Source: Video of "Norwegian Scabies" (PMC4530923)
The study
A single case. A 48-year-old man came to an emergency department with body aches and a chronic rash, with thick, diffuse yellow crusting of the skin and red erosions. He had previously had two unsuccessful treatments for presumed scabies and a recent diagnosis of psoriasis. He was treated for septic shock while scrapings of the crusted skin were examined under a microscope.

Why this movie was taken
It records that examination of the scrapings. The caption calls it videodermatoscopy, but the text refers to microscopy of scrapings, and the frames show a round, bright, transmitted-light-like field with a dark surround; the exact set-up is not stated. There is one panel and no fluorescent marker; no stain is mentioned. The position of the lit area differs between the first and last frames, so changes in illumination or framing should be separated from movement within the sample. Magnification, frame interval and scale are not given, and no clock or scale bar is visible.

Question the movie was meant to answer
What is present in the crusted skin scrapings, and does anything in them move on its own?

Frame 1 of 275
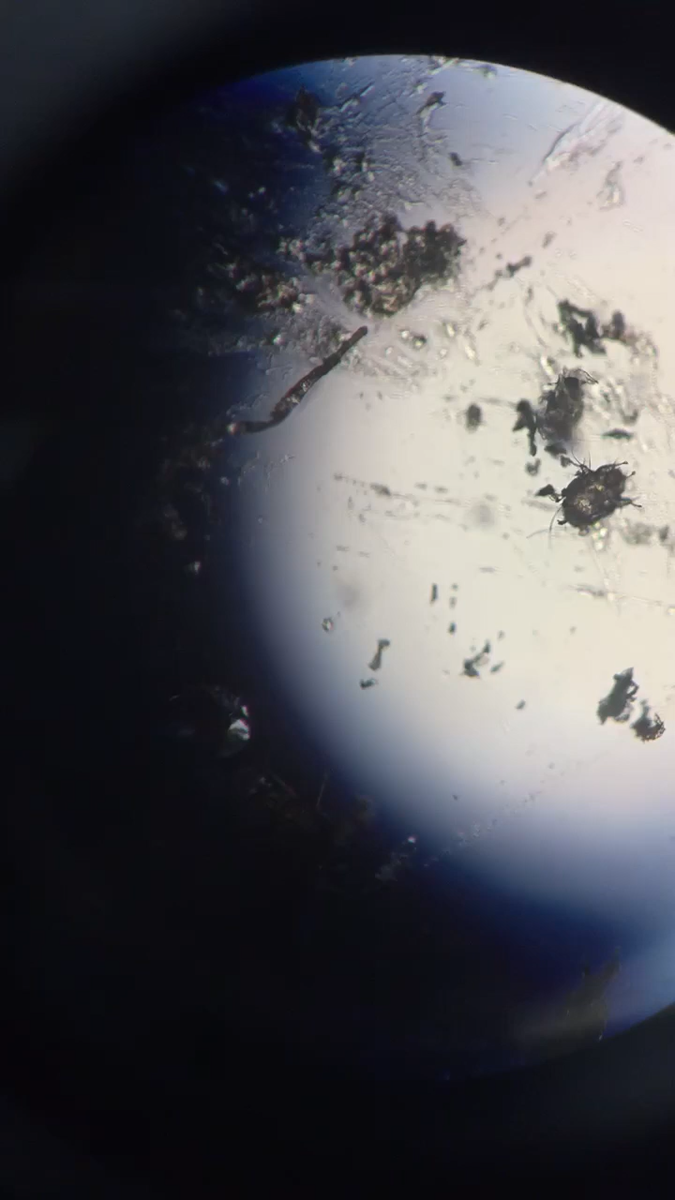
The scraping holds shed stratum corneum and, probably, the parasites living in it: beside a clump of dark debris lies an oval, rounded body with short, stubby projections and long trailing bristles, the body plan of a mite such as *Sarcoptes scabiei*. A second bristled body of similar size lies next to it and is probably another mite, though its outline is less clear. The granular masses, flakes and dark fragments around them fit keratin crust, with perhaps mite faeces or broken cuticle, but their identity is uncertain; the long, dark, segmented-looking strand could be a hair or fibre.

In scabies generally, females tunnel through the stratum corneum, feeding and laying eggs, while the host's immune response normally keeps numbers low. When that control fails, mites multiply enormously and the epidermis thickens into crusts, which can be mistaken for psoriasis; fissured, eroded skin then lets bacteria in, a plausible route to this man's septic shock.

The film tests whether these bodies are alive. A living mite should flex its legs independently of the surrounding flakes, whereas drift would carry everything together. One frame shows anatomy only, so whether they live is still open.

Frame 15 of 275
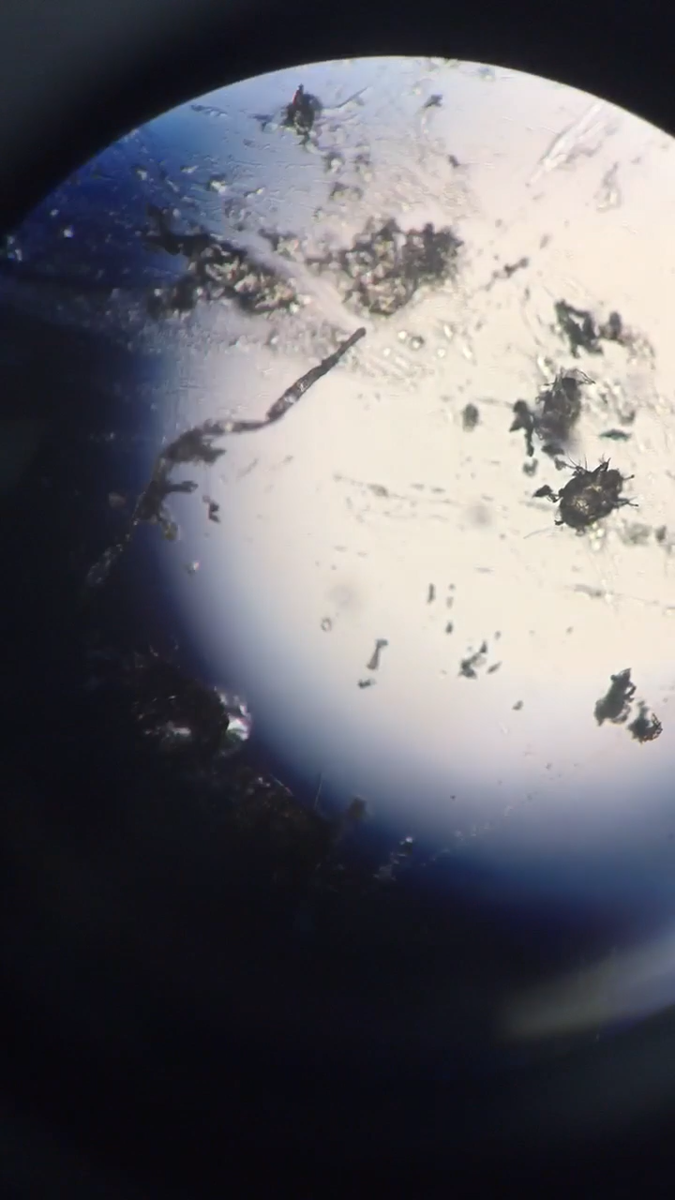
The small mite is alive, because one of its legs swings while everything around it stays put. On the flank facing its neighbour, the leg nearest the narrow end first lay stretched forward; it has now swung back to stand almost upright. A second leg behind it, with a small dark flake stuck to its tip or bristle, dips slightly. At the opposite end the long trailing bristle draws in until it is hidden against the body, probably because a hind leg has moved beneath it. The body outline, the neighbour and the keratin flakes hold their relative positions and remain equally sharp, so drift, light and focus do not explain this. A thin line farther out never moves and is not the bristle; it could be a hair or a crease in the film.

The mite does not advance, so it is probably stuck, or its feet find no grip in the mount. The widening light uncovers more crust rather than adding to it. The strand's hidden part carries ragged, branching pieces, so a fibre with adhering keratin or a rolled strip of stratum corneum fits better than a clean hair. A compact dark body beyond the granular clumps shows too little anatomy to call a mite.

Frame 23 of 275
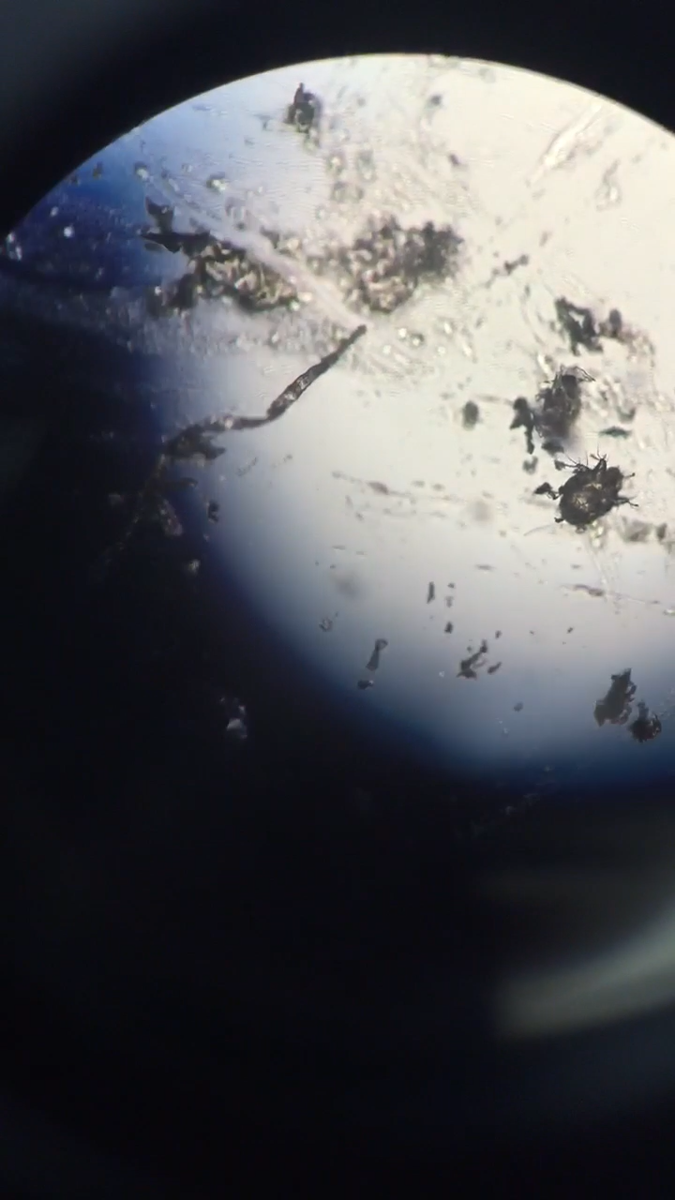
The small mite keeps working its legs. The front leg on the flank facing its neighbour continues backward and bends, so its stalked tip and fine bristles now point toward the rear. The second leg, with the dark flake at its end, sinks further toward the body. The long trailing bristle stays tucked out of sight. The mite's body, its bristled neighbour, the strand and the keratin flakes all keep their places, which makes this leg flexing and not drift.

The mite's build is also clear: a rounded, partly translucent body with short, jointed legs. Two of them project from the narrow end on thin stalks with knobbed tips, as the front legs of *Sarcoptes* generally do, so this end is probably the head. Its neighbour carries fine, bristle-like processes, which modestly strengthens the case for a second mite, but nothing on it moves.

The crust and dark body beyond the strand fade only because the lit area contracts; nothing has crawled away or dissolved.

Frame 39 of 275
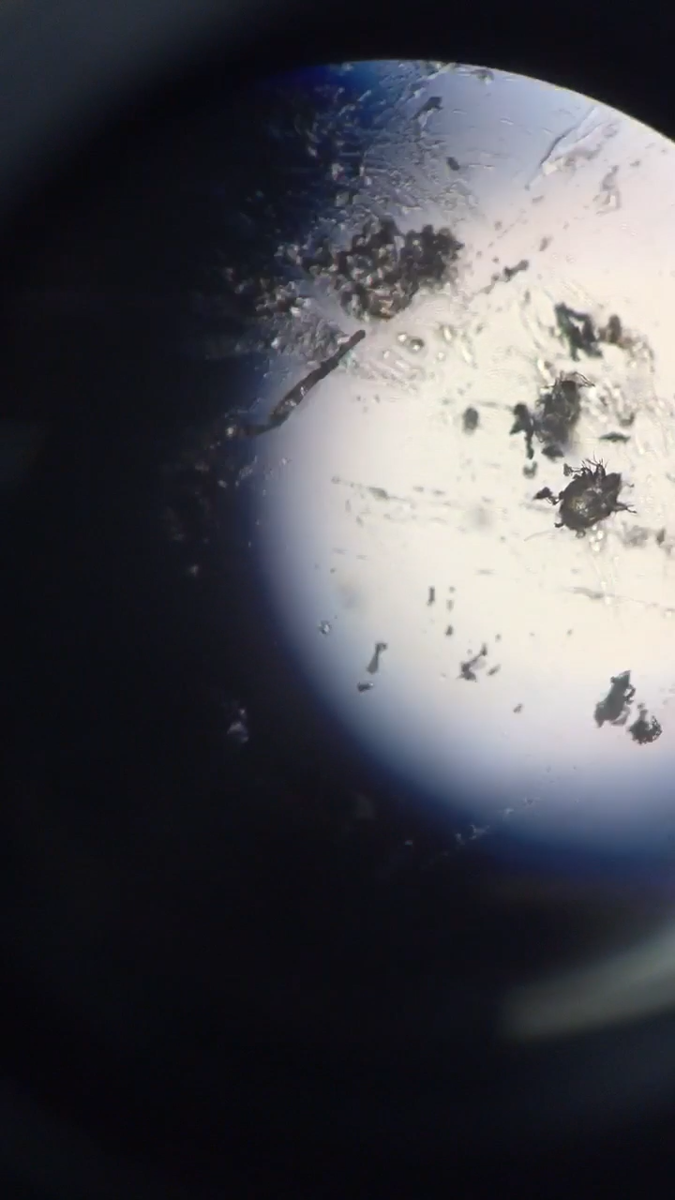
The small mite draws its legs together. The front leg now stands upright with its bristled tip bent over toward the rear, while the second leg arches up and pulls its dark flake forward, toward the front leg. At the narrow end, one of the knobbed stalks fades and bends as that leg draws in. The legs move against a body, a neighbour and flakes that all stay in register, and flakes beside the mite remain as sharp as before. The mite is not walking, so these strokes gain it nothing here; in a burrow, similar strokes would push against keratin.

The scraping itself is stable. The two ragged dark pieces beyond the mites dim and then return in the same place as the illumination moves. Their jagged edges would suit torn crust or mite fragments, and neither shows clear legs. Oblique light resolves the clump near the strand's tip into packed, rounded lumps. These could be clustered keratin fragments or mite faecal pellets, which commonly accompany *Sarcoptes* in scrapings; nothing here distinguishes them, and no egg is clearly recognisable.

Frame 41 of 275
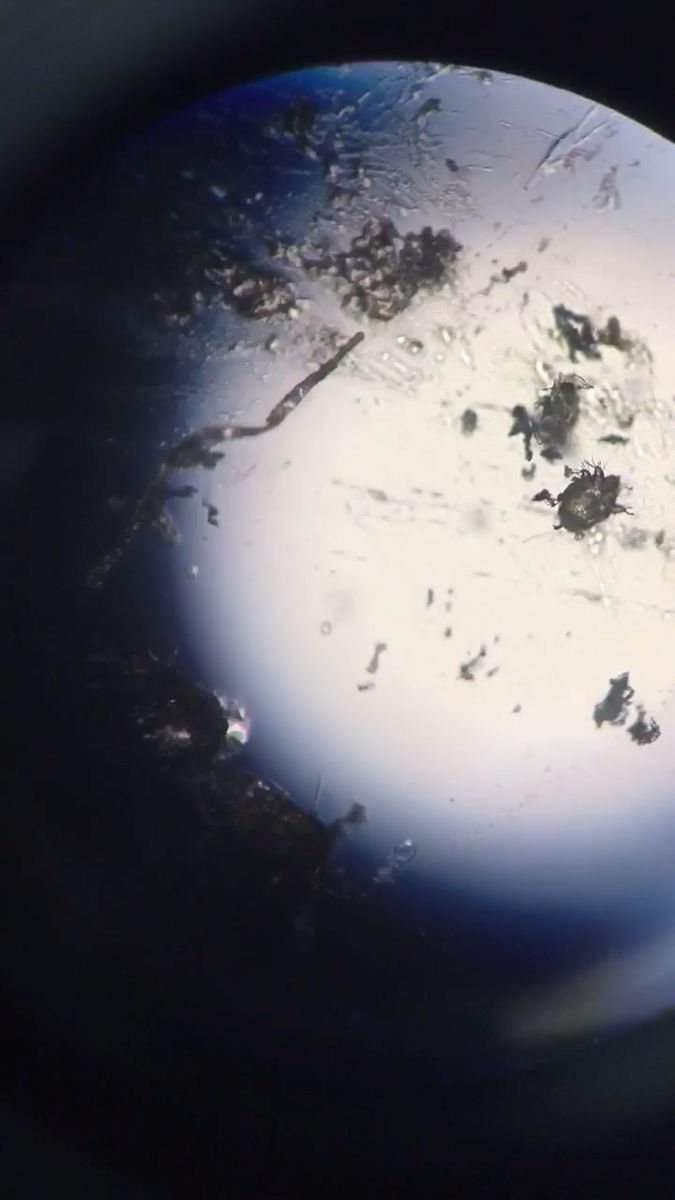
The small mite's legs barely change over these two frames. They stay half gathered, the front one upright and the second arched beside it, as part of a slow stroke seen only across longer stretches. Its body and its bristled neighbour stay in register with the flakes.

What the widening light adds is more of the crust. Large, nearly opaque material with a ragged border appears away from the mites, brightening in place rather than arriving. It could be thick, compacted corneocytes, which in crusted scabies pile up and can shelter many mites, or it could be further mite bodies; too little of the outline is lit to tell. The fine spike at its edge could be a mite bristle, a hair fragment or a keratin splinter. A small, clear-rimmed oval body nearby could be an egg, a bubble or a flake, since no shell or embryo is resolved. The strand's ragged far end reappears unchanged, which fits inert material.

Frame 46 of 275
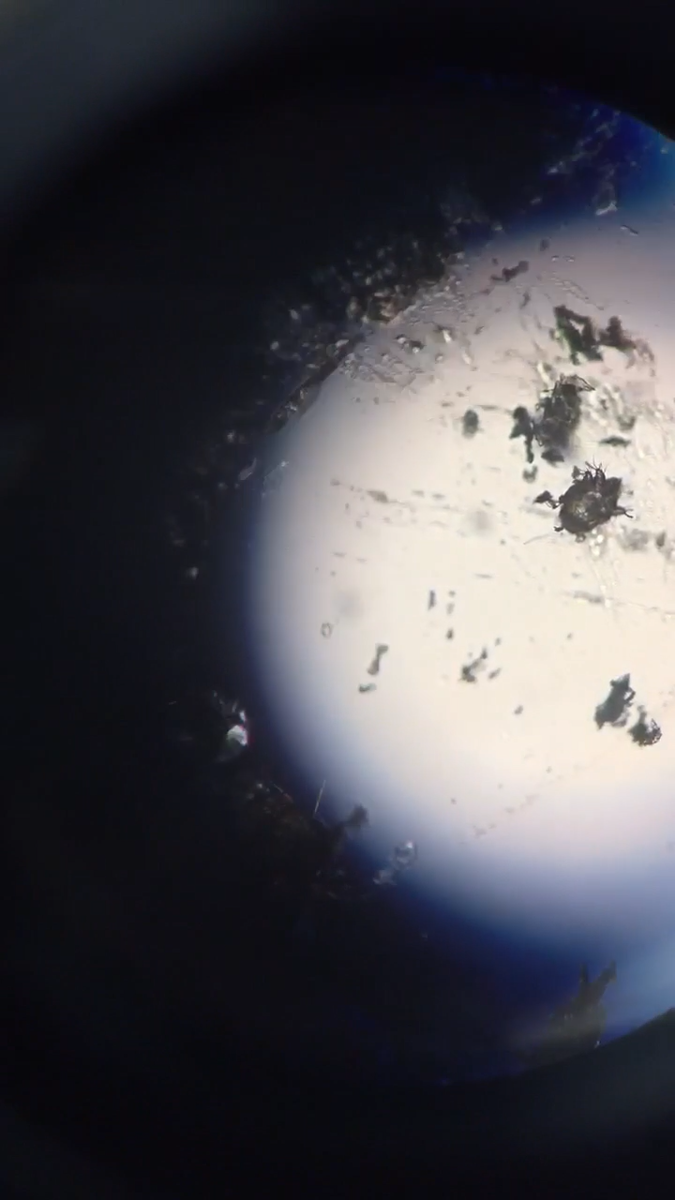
The small mite's second leg continues forward. It carries its dark flake several flake-widths-worth closer to the upright front leg, by about a tenth of the mite's length, and the bristled tips of the two legs now stand close together. The body, the neighbour and the adjacent keratin pieces do not shift with them, so the mite is moving its own limb and the flake is along for the ride. The neighbour shows no such movement.

The crust has not changed. The granular clump, the strand and the dense dark material darken where they lie as the light withdraws, so nothing has dispersed or crawled off. The lighting also reveals rough crust at the far margin and a ragged piece with pointed projections. It is probably a torn sheet of stratum corneum, since it has no rounded mite body or jointed legs, although a broken parasite cannot be excluded. Debris extending this far fits the heavy shedding typical of crusted scabies, but does not by itself show a heavy mite burden.

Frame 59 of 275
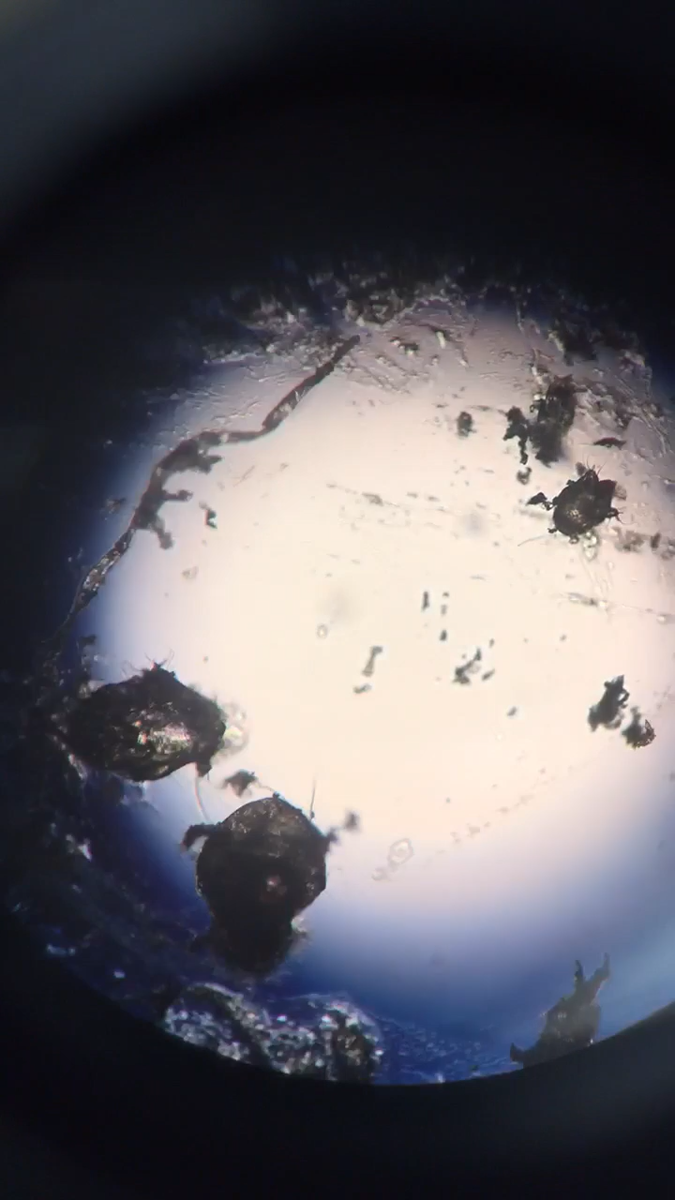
The small mite gathers its legs further. The second leg sweeps forward until its tip meets that of the front leg, lifting the attached dark flake above the body. At the narrow end, one stalked foot curls inward and the other bends. The darker, lower-angle light alters the contrast, but it would not carry a flake across the mite while the neighbour and the debris keep their places. The body does not advance, as expected if the strokes find no grip.

The widening light now shows two separate, rounded bodies near the strand's far end. One carries fine, curved bristles along its edge. The other has a hooked, leg-like projection and a long, thin bristle at its margin. Both are probably mites, although compact crust with adhering hairs is not excluded. They are clearly larger than the first mite; in *Sarcoptes* generally, adult females outsize males and immature stages, so mixed stages are possible. If so, this scraping holds several mites, as expected when immune control fails. Neither of the large bodies moves. The glistening sheet beyond them is probably keratin crust.

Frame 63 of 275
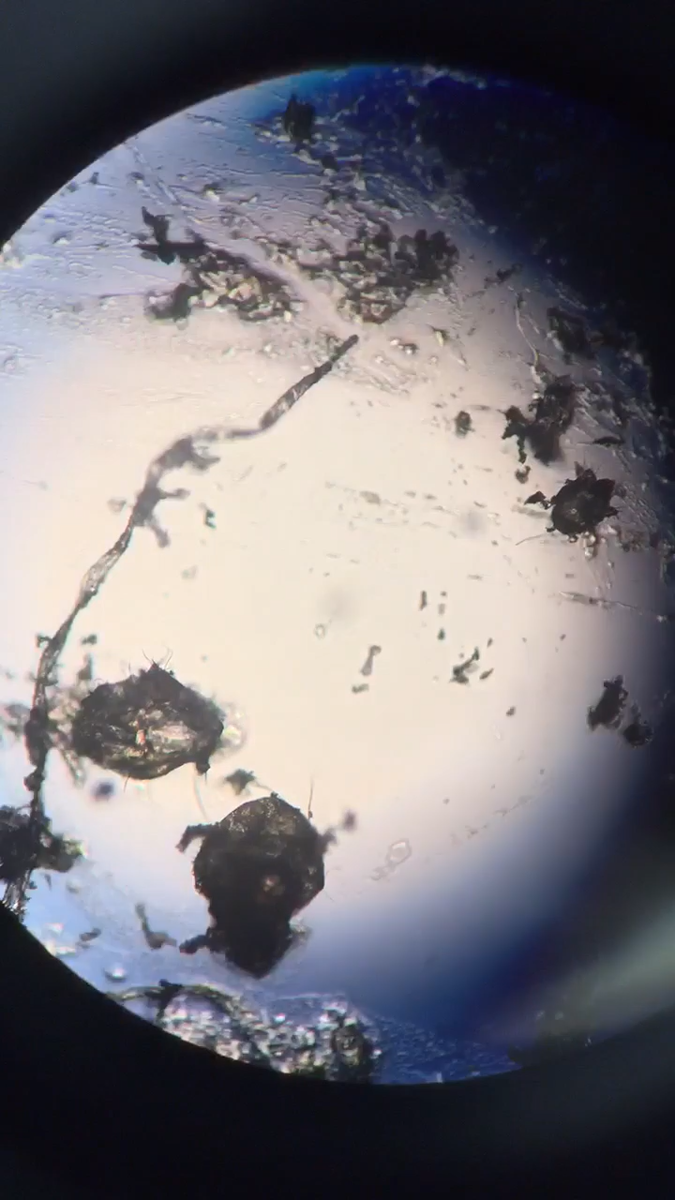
The small mite holds its legs gathered, with the bristled tips together and the dark flake raised above them; over so few frames no further stroke can be made out. The two large bodies keep their spacing to each other, the strand and the flakes. The hooked projection on the lower one looks slightly shifted, but the light across it changed too, so leg flexing is not shown for it.

Light passing around the two large bodies strengthens their reading as mites. One has a rounded back with a cluster of fine bristles. The other narrows to a blunt end flanked by a stubby projection, with a long bristle toward the opposite end. In *Sarcoptes* generally, short front legs flank the mouthparts and hind legs may carry long bristles, so the narrow end is possibly the head, though adhering crust could mimic this.

The granular debris near the strand's tip now resolves into two heaps of pale and dark lumps, probably broken keratin with possible mite faeces. The strand continues past the large mites into another dark clump, uncovered rather than grown.

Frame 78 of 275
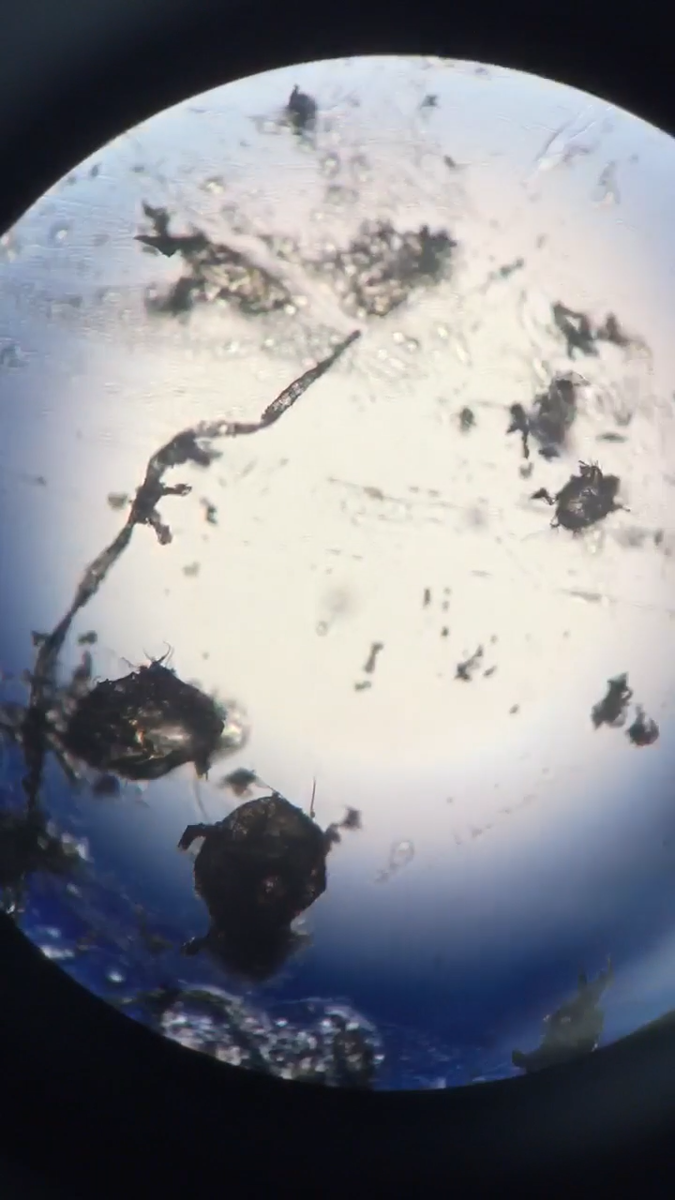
The small mite keeps its legs bunched together, the dark flake still at their tips, so it is probably between strokes. The legs and flake look different at the end mainly because the light and the focal plane shift. As the flat keratin and granular heaps blur, the bristles on the upper large mite and the curved legs of the small one sharpen. This fits thick bodies standing at a different depth from the keratin film. At the small mite's rear, the base of the long bristle can again be made out, curled close to the body.

The two large bodies keep their places among the flakes and do not stir. The small mite's neighbour blurs with the keratin, so its outline cannot be judged here. The ragged piece at the far margin reappears in place, compact and spiked; another mite is possible, but so is torn crust. Beyond the small mite, the light uncovers only sparse, thin, folded flakes, probably shed corneocytes.

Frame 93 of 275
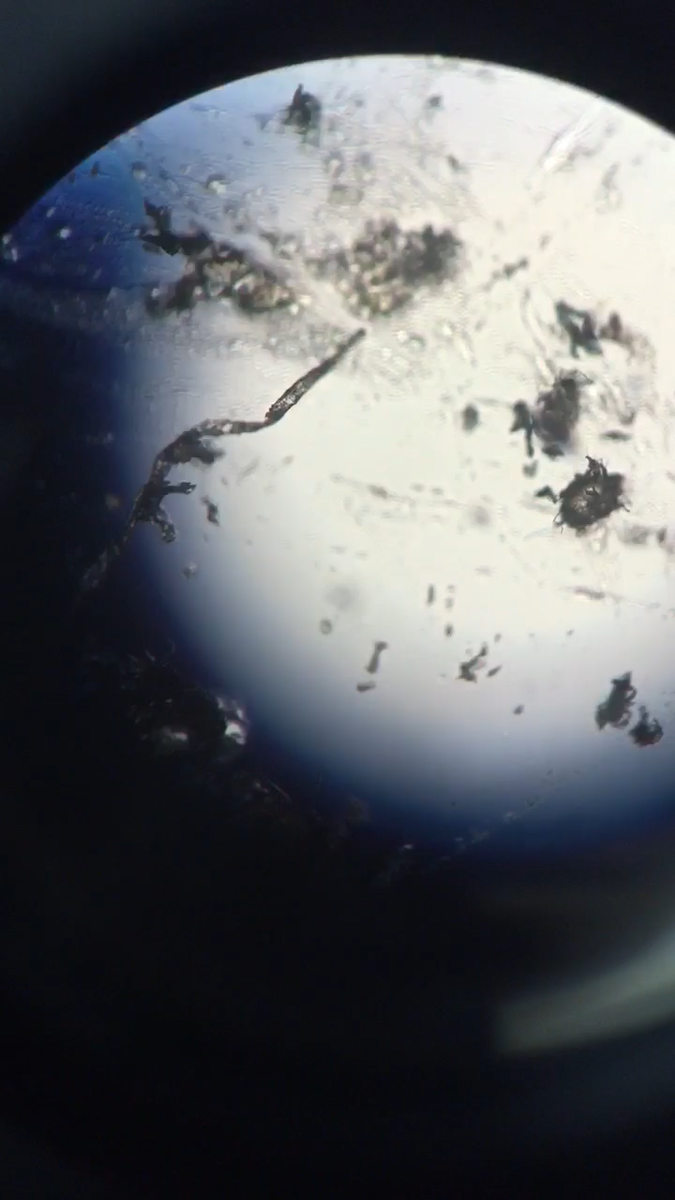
The small mite stirs again. The dark flake at the leg tips, which lay across the front of the bunched legs, is tipped upright as the second leg straightens, while the legs' bases, the neighbour and the nearby debris stay still. The long bristle remains curled in a loop against the rear. These are small, slow adjustments of limbs held close together, but they come from the mite, since the keratin around it does not follow.

Stronger light through the body shows a paler centre inside a dark, spiky rim, which fits a body that passes some light, though such paleness depends on the lighting angle. Its ragged neighbour again shows fine points along its edge, compatible with a second mite, although torn crust is not excluded.

The upper large mite's bristles keep much the same arrangement until shadow covers them, and both large bodies darken where they lie; neither crawls away. The pair of small dark pieces farther away also looks jagged, but without a clear body plan they could be crust or mite fragments.

